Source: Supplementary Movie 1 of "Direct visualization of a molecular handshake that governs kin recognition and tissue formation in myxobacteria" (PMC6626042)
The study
The authors tag outer membrane proteins of the social, gliding soil bacterium Myxococcus xanthus with fluorescent proteins and image live cells, to study how the cell surface receptor TraA behaves. Earlier work had shown that TraA, together with its partner TraB, is needed for cells to recognise one another and exchange outer membrane material.

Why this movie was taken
It follows two motile cells that both carry a functional TraA-mCherry fusion, as they interact. The cells are live on an agarose pad. Magenta appears to be TraA-mCherry, overlaid on a grey transmitted-light image (probably phase contrast); the colours are not explained in the frames. There is one panel. In the first frame the two cells are outlined with dotted lines and marked by hollow arrows; other cells are also in view. Frames are 30 s apart and the printed clock runs from 0 to 9.5 min; some frames are repeated in the file. No scale bar is visible in the first or last frame.

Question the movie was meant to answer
How is TraA-mCherry distributed on the cells over time, and does its distribution depend on how the two cells are positioned relative to each other?

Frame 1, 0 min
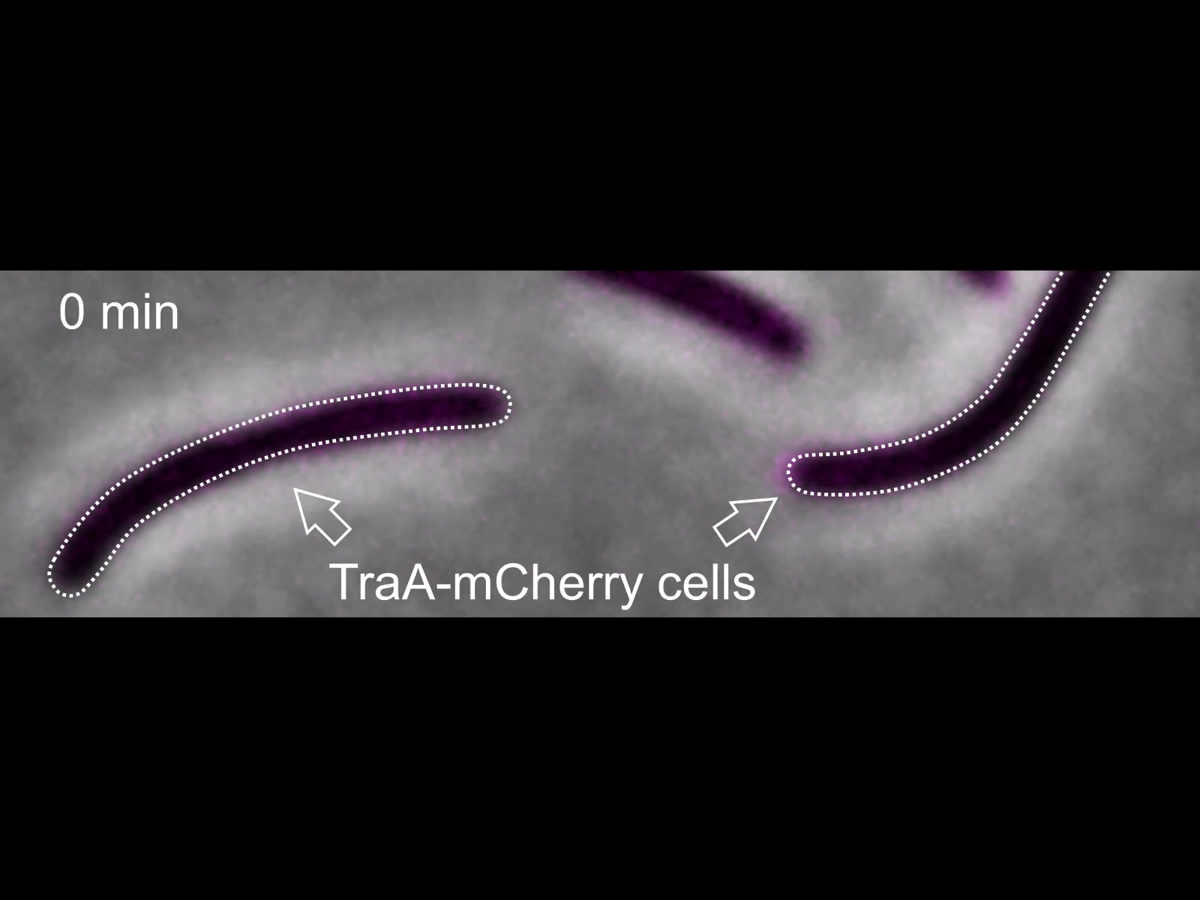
Myxococcus xanthus is a long, flexible, Gram-negative rod that glides over surfaces, reverses by swapping its leading pole, and repeatedly meets its neighbours. Its outer membrane carries the receptor TraA, which acts with TraB. Earlier work suggests that TraA on one cell binds a compatible TraA on another, and that this recognition precedes the exchange of outer membrane lipids and proteins. Both outlined cells carry functional TraA-mCherry, so either can present the receptor to the other. If TraA can move within the membrane, binding across a contact could trap it there and gather it from the rest of the surface; if it is anchored, its pattern should change little when cells meet. The movie can separate these possibilities by following receptor position as the cells move.

At 0 min the two cells are apart, with a clear gap between their facing ends, so they have no visible contact with each other. TraA-mCherry is weak and spread along both bodies, without a bright cluster; the slight signal at the right-hand cell's near pole is too faint to call an accumulation. The receptor is probably dispersed and largely unengaged, although the dark cell bodies in the overlay could hide small clusters. This is the pre-contact baseline.

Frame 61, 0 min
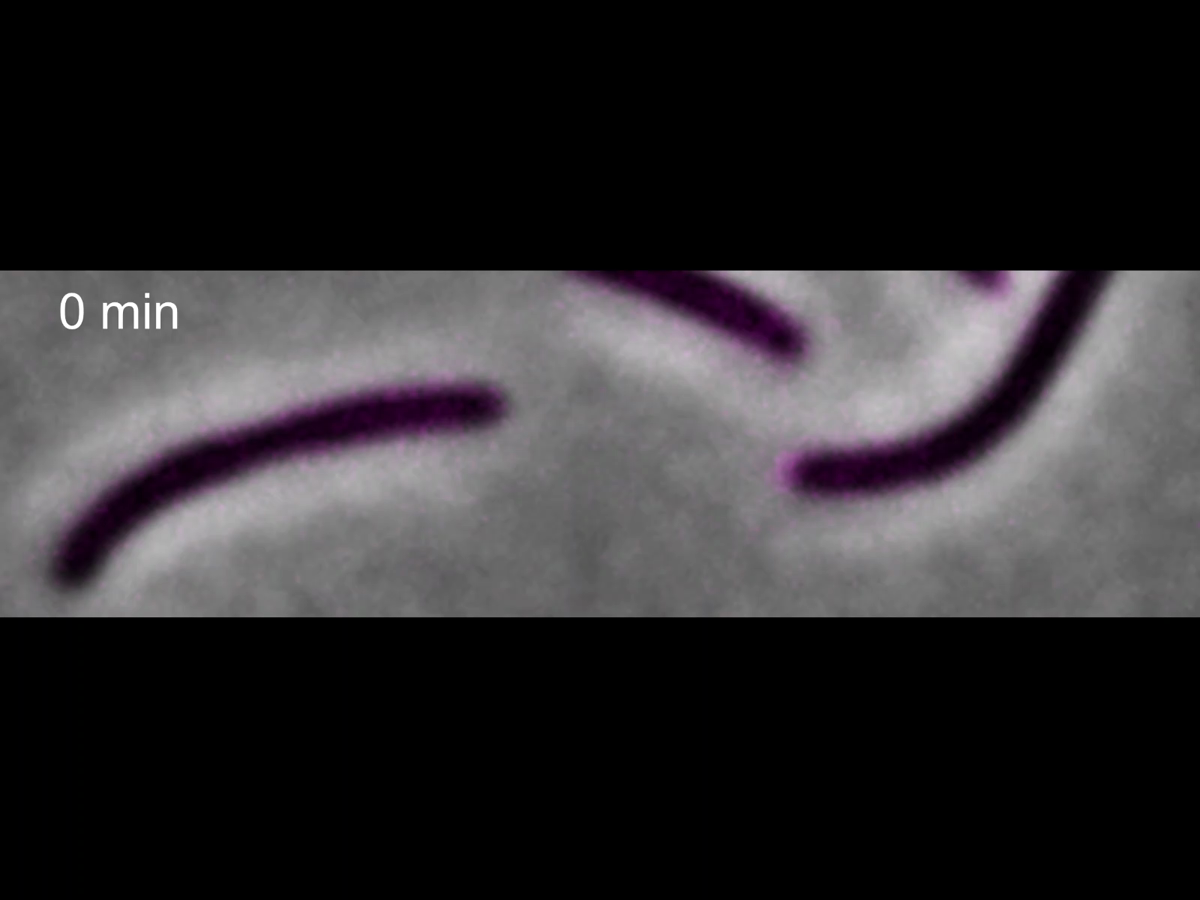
The cells have done nothing new, because this is the same 0 min time point with the outlines removed. The two cells are still apart, so the frame adds no information about movement or receptor dynamics.

It does give a clearer view of the pre-contact state. TraA-mCherry lies weakly along both cell bodies and their margins, with no bright cluster at either facing pole. The faint signal at the right-hand cell's near pole persists without the outline, so the drawn line did not create it. It could be a slight polar enrichment, or simply fluorescence that shows better against the brighter surroundings of the cell tip, and it remains too weak to count as clustering. The neighbouring cell between them also has a diffuse signal, so the dispersed pattern is not peculiar to the marked pair.

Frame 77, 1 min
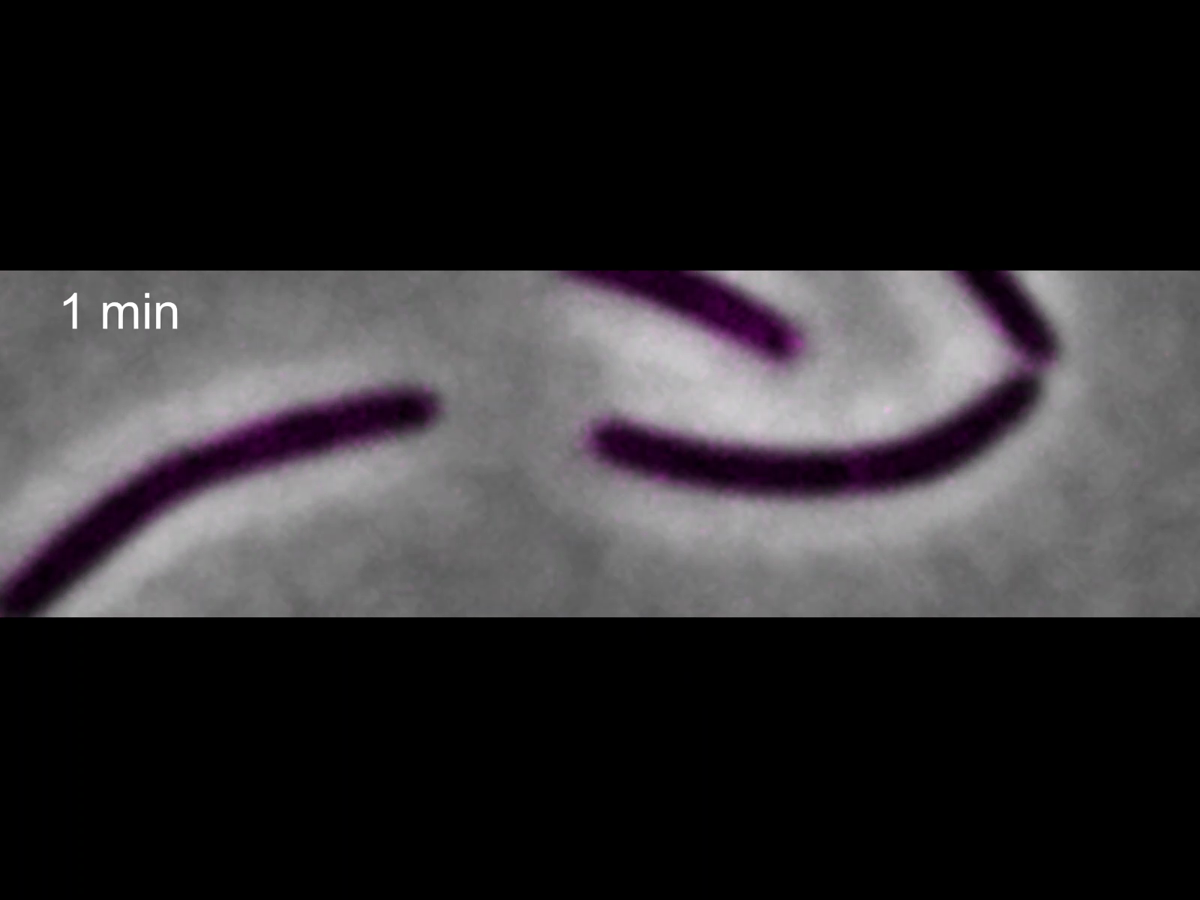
The right-hand cell is gliding toward the left-hand cell and catching up with it. It advances with its near pole in front and moves further in the second half-minute than in the first, while its partner retreats more slowly in the same general direction. The gap shrinks, so this is a pursuit rather than two cells closing head-on. Gliding is probably driven by the Agl-Glt adhesion motors, though type IV pili could contribute; the movie does not distinguish them.

TraA-mCherry remains dispersed on both moving cells, so gliding alone does not gather it into a bright cluster. The faint signal at the pursuer's leading pole has weakened by 1 min, arguing against a stable polar pool there.

A third cell has glided in behind the pursuer, its tip touching or nearly touching the trailing pole. No receptor cluster appears at that junction; any contact may be too small or too recent, or may not be a true contact.

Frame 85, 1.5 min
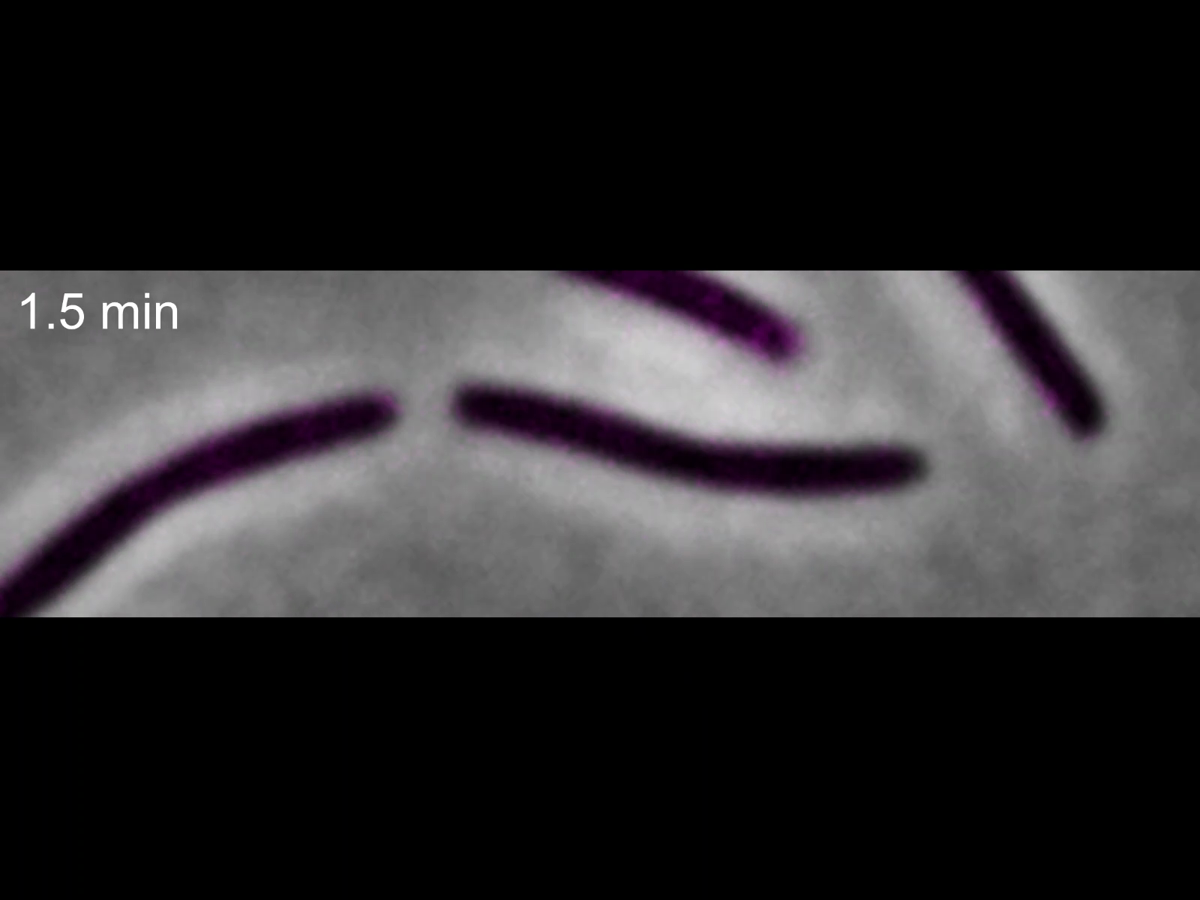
The pursuing cell is closing fast on its partner: it glides more than a quarter of its body length in 30 s, while the left-hand cell moves ahead more slowly, so the gap shrinks by more than half. Its flexible body changes from a single arc to a gentle S as its front turns toward the partner's trailing pole. It may be following slime left by that cell, as *M. xanthus* is known to do, but no trail is resolved here.

The two cells still do not touch, and TraA-mCherry remains dispersed on both, so closeness without contact does not gather the receptor. The pursuer's faint leading-pole signal is now almost gone, while the partner's trailing tip shows only a weak trace.

The pursuer has also pulled away from the third cell, which continues along its own axis. Neither separated pole keeps a bright receptor cluster, so any contact there was probably too brief or slight to build a lasting one.

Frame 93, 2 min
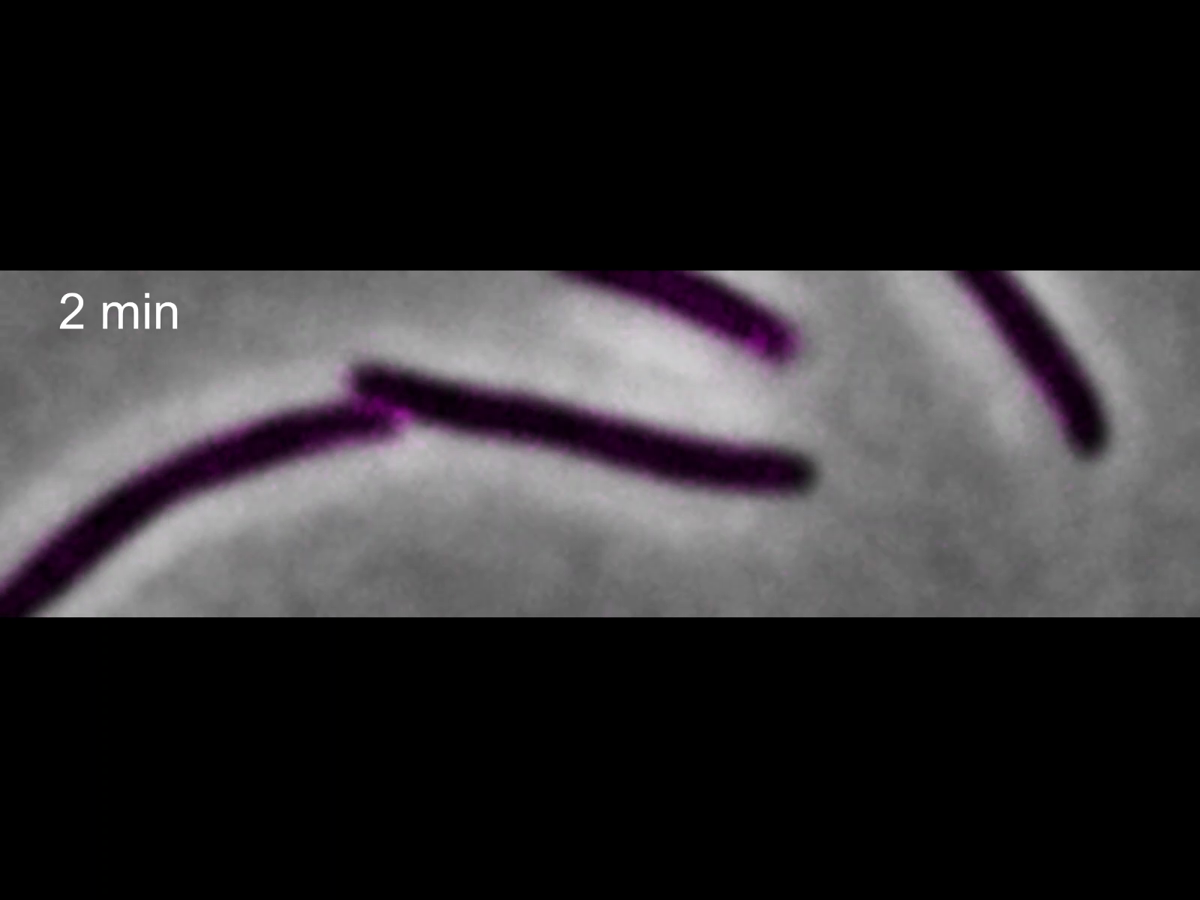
The pursuer has caught its partner, and TraA-mCherry is beginning to gather where the two cells meet. In 30 s the pursuer glides just over a fifth of its body length while the partner barely moves, so its leading pole slides past the partner's trailing pole and the cells overlap side by side for roughly a tenth of a body length. The pursuer's S-bend also largely straightens.

TraA-mCherry is now brighter along this overlap than along either cell's flanks, whereas the same poles were weak before touching. The contact is less than 30 s old, too short for new synthesis to be a likely source. Mobile receptors are probably diffusing in and being held by TraA on the opposing cell. Still, two adjoining membranes add their signals, and the nearby cell above shows a fairly bright pole without visible contact. The enrichment is therefore suggestive, and needs to strengthen or follow the contact as the overlap changes.

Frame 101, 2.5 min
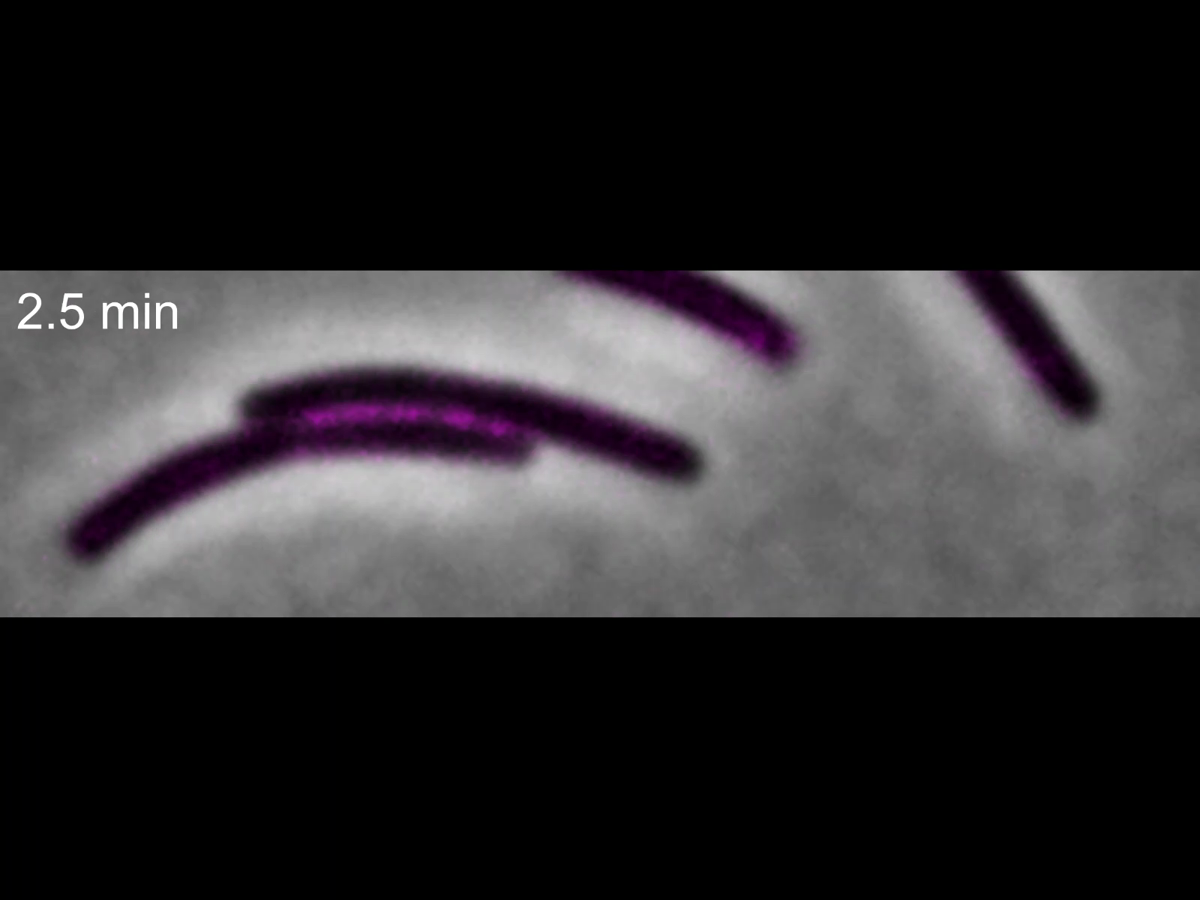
The partner has reversed. Its former trailing pole now leads, and it glides back more than a quarter of its body length while the pursuer advances about a quarter of its own. The pursuit has become an antiparallel slide, and the side-by-side overlap grows from about a tenth to roughly 60% of a body length. Its near-standstill at 2 min may have been part of this reversal; one event cannot show that contact caused it.

TraA-mCherry now forms a bright, patchy band along most of the shared interface, while outer flanks and unpaired segments stay weak. The partner's pole, bright at 2 min, is now dim just beyond the band, so the accumulation belongs to the contact rather than to a pole. This strengthens the case for mobile receptors captured by TraA across the junction. Adjoining membranes add signal, but the band fades toward both overlap ends, where contact is newest, perhaps because capture takes seconds or the membranes are less closely apposed there.

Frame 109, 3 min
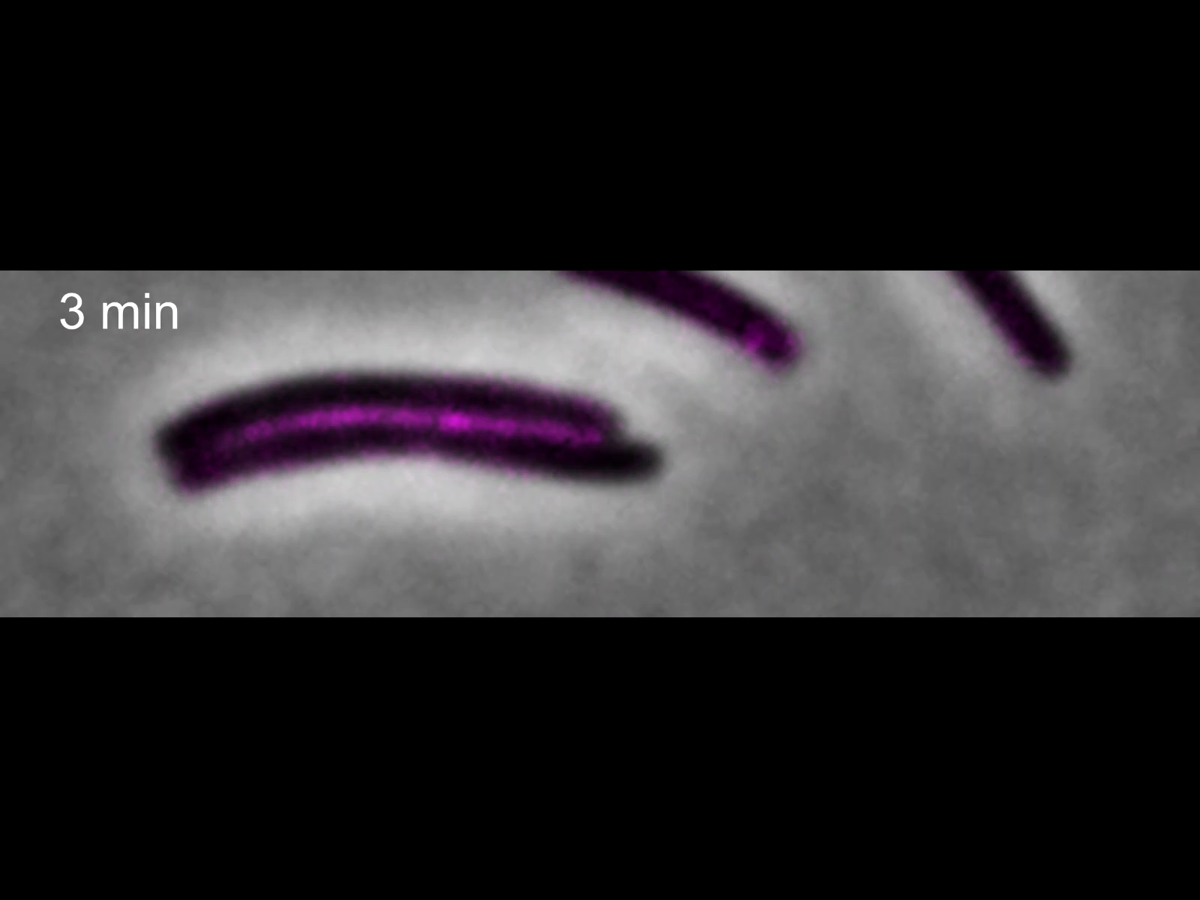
The two cells are zippering into almost full side-by-side contact, and the TraA-mCherry band lengthens with the junction. The partner glides about a quarter of a body length and the pursuer nearly a fifth in opposite directions, raising the overlap from roughly 60% to about 90%. Their bodies now follow one shared curve; TraA-mediated adhesion may help hold them together, but it has not stopped the sliding.

The band is brighter and more continuous, with one especially bright patch, and it reaches newly paired membrane near the pursuer's trailing pole, so capture there takes less than 30 s. The partner's leading tip has slid past that pole and is dark, suggesting that receptors stay with the junction rather than travel with the tip. Yet the band still fades near the pursuer's leading pole, so accumulation is uneven.

The neighbour above keeps a bright subpolar spot without visible contact, so not every TraA cluster here can be assigned to a junction.

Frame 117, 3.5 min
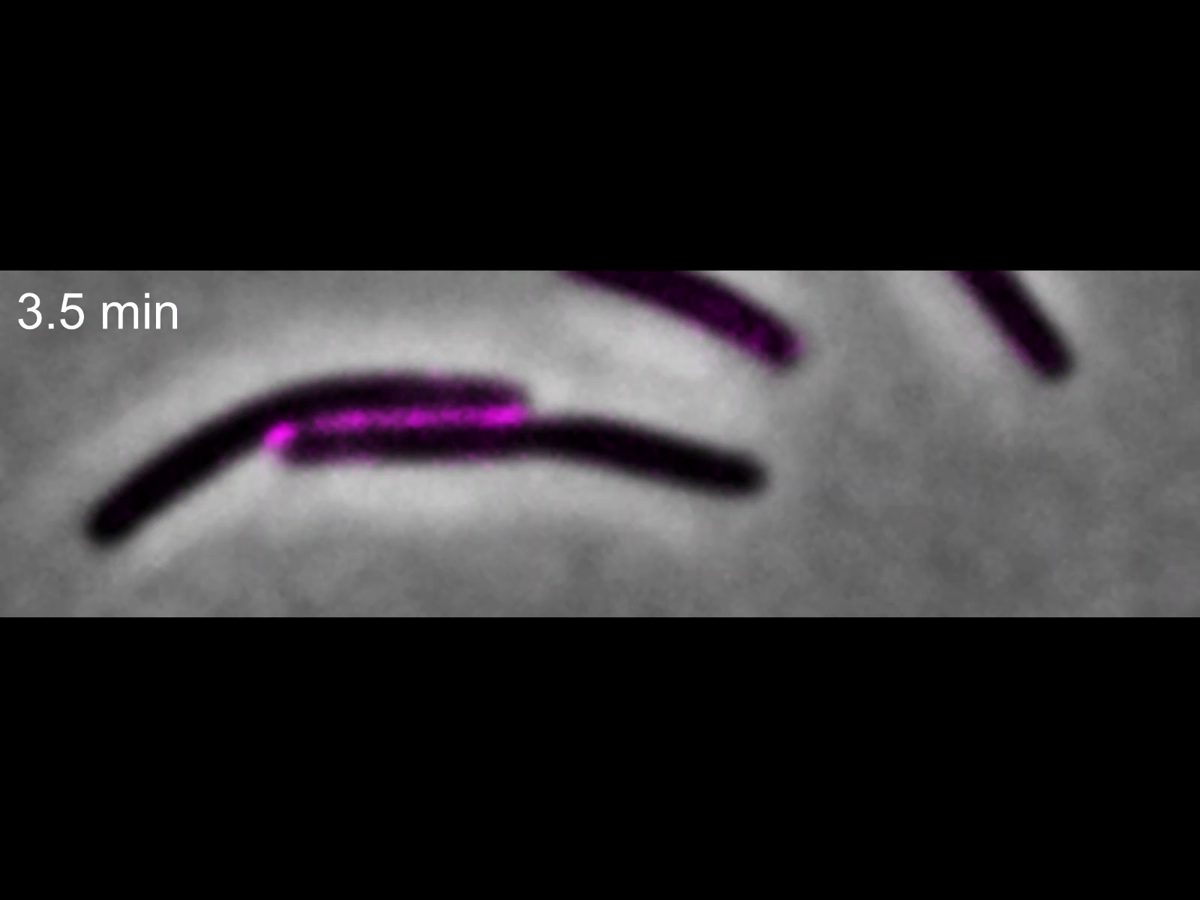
The cells have passed full alignment and are now sliding apart. Each glides about a fifth of a body length in its own direction, so the contact shrinks from roughly 90% to about half a body length. TraA-mCherry is compressed rather than released: the shorter junction is much brighter, most intensely where each trailing pole meets the other cell's flank. The partner's trailing pole, faint at 3 min, now carries an intense cluster.

The freed leading halves have fallen to about a third or less of their signal before contact, while the neighbour above is unchanged from 3 min, so a brightness change across the field cannot explain this. Bound TraA pairs probably hold together and are dragged rearward through each fluid outer membrane as the bodies slide past, leaving the fronts depleted. Adjoining membranes alone would not darken the exposed halves.

The upper neighbour's subpolar spot is dimmer but still in place, so this contact-free cluster has outlasted more than one frame and needs a source other than this pair's junction.

